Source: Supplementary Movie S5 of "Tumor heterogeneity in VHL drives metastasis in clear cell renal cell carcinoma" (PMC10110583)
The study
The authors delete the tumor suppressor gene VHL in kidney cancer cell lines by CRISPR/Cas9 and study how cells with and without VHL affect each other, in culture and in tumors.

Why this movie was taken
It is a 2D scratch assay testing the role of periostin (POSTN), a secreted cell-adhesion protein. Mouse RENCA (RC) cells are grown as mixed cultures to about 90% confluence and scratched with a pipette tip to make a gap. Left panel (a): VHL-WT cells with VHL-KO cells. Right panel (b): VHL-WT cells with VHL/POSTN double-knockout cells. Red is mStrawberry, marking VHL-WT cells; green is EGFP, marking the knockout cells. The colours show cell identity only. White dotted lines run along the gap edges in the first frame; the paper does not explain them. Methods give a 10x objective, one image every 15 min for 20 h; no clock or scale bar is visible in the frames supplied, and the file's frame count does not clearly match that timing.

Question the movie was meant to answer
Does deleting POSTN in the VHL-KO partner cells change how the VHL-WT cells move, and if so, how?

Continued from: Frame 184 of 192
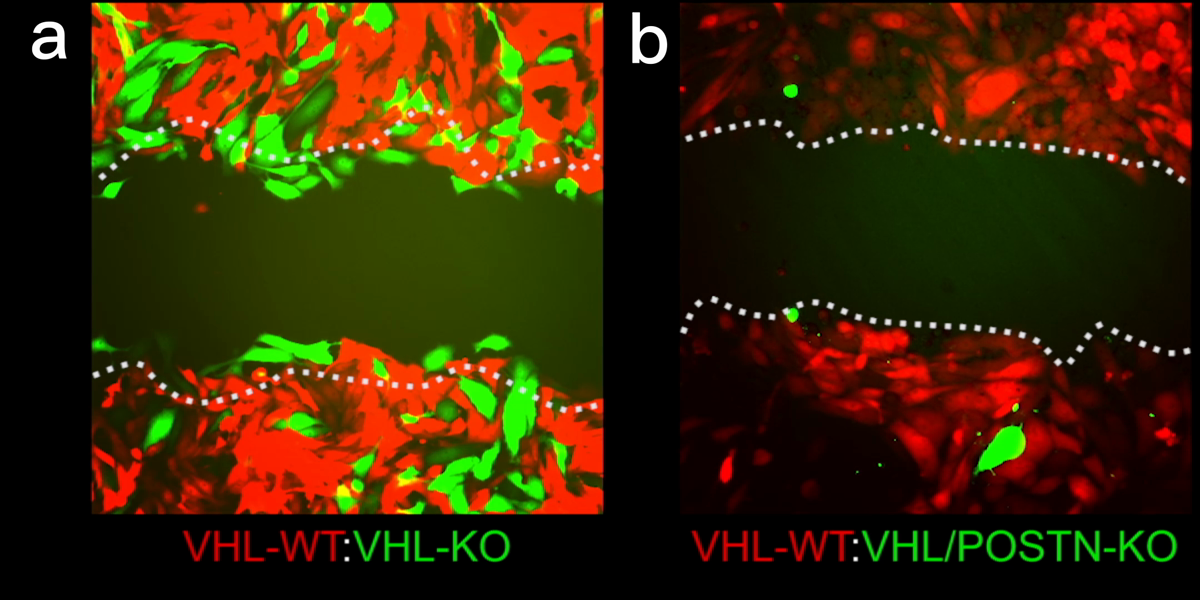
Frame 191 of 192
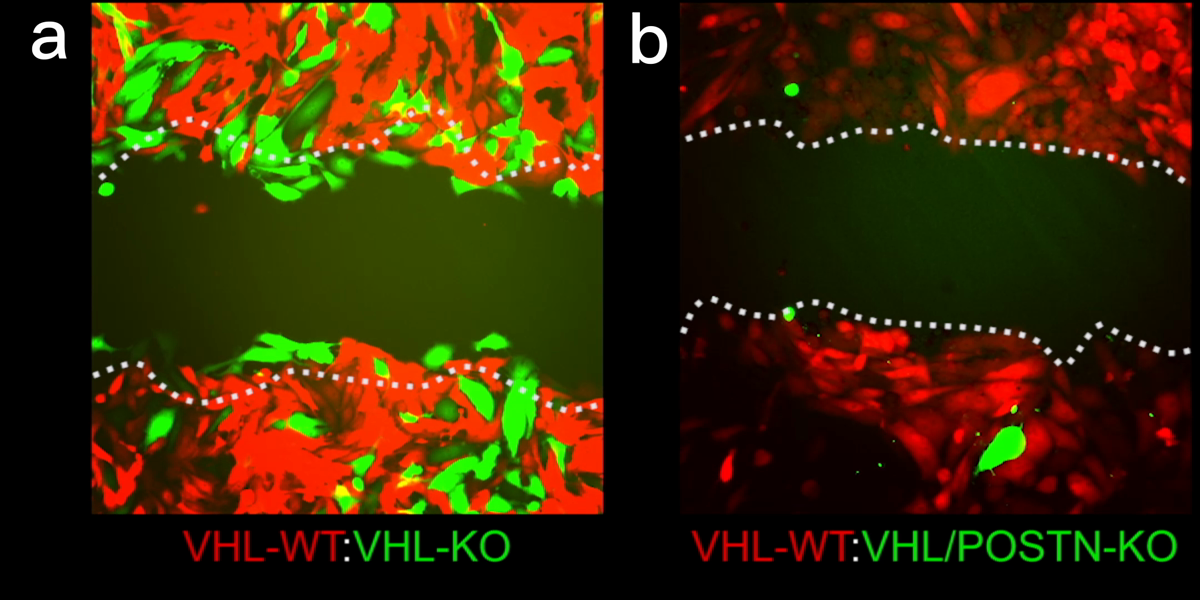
The VHL-KO cell at the far end of the crescent leader's margin finishes letting go of the substrate: its contracted, angular body becomes a compact sphere and stays round without splitting. It could be entering mitosis, as neighbours apparently did, or simply have lost adhesion. Elsewhere in this mixture the knockout cells and the WT wedge hold their front.

In the double-knockout mixture, WT cells make no headway, and one small, round EGFP-marked body drifts slightly at the margin without spreading. The EGFP-channel haze brightens and fades back over the empty gap, which is background rather than invading cells.

Over the whole movie, WT cells beside VHL-KO partners end past the starting line along roughly 70–80% of both margins, reaching about a cell length, close to the depth of the knockout cells themselves. Beside double-knockout partners the WT front stays where it began, and neither gap closes. That fits knockout-derived periostin helping WT cells migrate, perhaps through integrin adhesion. But nearly all cells seen in the second mixture are WT, so the effect of missing partners cannot be told from that of missing periostin. That recording also holds only 61 distinct images against 81, so equal frame numbers may not be equal times. Doubtful WT health and division at the VHL-KO front add to the uncertainty.

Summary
VHL-KO cells led a slow invasion of the gap with VHL-WT cells close behind, while the double-knockout mixture barely moved. In RENCA cells, other work found that VHL loss drives a more mesenchymal, migratory state and raises POSTN through HIF-1α [PMC4928183]; periostin binds integrins and can promote adhesion turnover and migration. Knockout cells reached the edge by frame 28. WT cells crossed it beneath a knockout leader between frames 40 and 52, and were past it along about a sixth of both margins at frame 76, half at frame 124 and 70–80% at frame 191. The advance stayed steady and slow, easing only near the end. Knockout cells divided at the front around frames 79–118 and 153–172, and probably 170–181; some WT cells divided too. Beside double-knockout cells, WT cells changed shape but the front did not advance, and neither gap closed. The VHL-KO panel holds 81 distinct images, which at one per 15 min is the stated 20 h, so WT crossing began at about 4–5 h. The double-knockout panel holds only 61: at the same interval it covers 15 h, stretched to the same length.

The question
Partly. WT cells advance less in the mixture whose partners lack POSTN: compare frames 52, 76, 124 and 191 with frame 1. Beside VHL-KO cells they move past the starting line by up to about a cell length on both margins; beside double-knockout cells they stay put, apart from a WT tip that already overlapped the line in frame 1. The contrast is already clear by about frame 144, when the VHL-KO panel has run 15 h, so unequal recording length does not explain it. It fits partner-derived periostin promoting WT migration. It does not prove it. Almost no EGFP-marked double-knockout cells are visible, so that sheet may behave like WT cells alone, and in the paper's Movie S1 WT cells alone hardly cross their line. In Movie S6, where EGFP partners are plentiful, WT cells advance with control reagent but hardly at all with anti-periostin antibody. That is better support, though haze limits that panel too. Each condition is one field, and some WT cells here look unhealthy. Replicates matched for density and partner ratio, plus periostin add-back, are needed.

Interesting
First, knockout cells cross before WT cells, and the earliest WT cells cross tucked beneath a knockout leader; by the end the two types reach similar depths. This could be leader–follower invasion through contact or deposited matrix. I am fairly sure of the order, not the mechanism. Ablating leaders, or seeding WT cells on matrix left by each knockout line, would test it.

Second, several knockout cells round and resolve into two bodies at the front (frames 79–118, 153–172, 170–181). Free space may release cells from contact inhibition. VHL-KO RENCA cells were reported to grow more slowly than parental cells in culture [PMC4928183], so increased division at the front would be notable, but it is unproven here because WT cells also divide behind it. A nuclear label and a proliferation block would separate division from migration.

Third, the one large double-knockout cell never travels and draws in from an angular shape (frame 1) to a teardrop (frames 124–191). Losing its own periostin might weaken adhesion or motility, but with one very bright cell I have low confidence; injury or excess reporter fits too. Tracking many double-knockout cells with and without periostin, alongside adhesion staining, would test it.

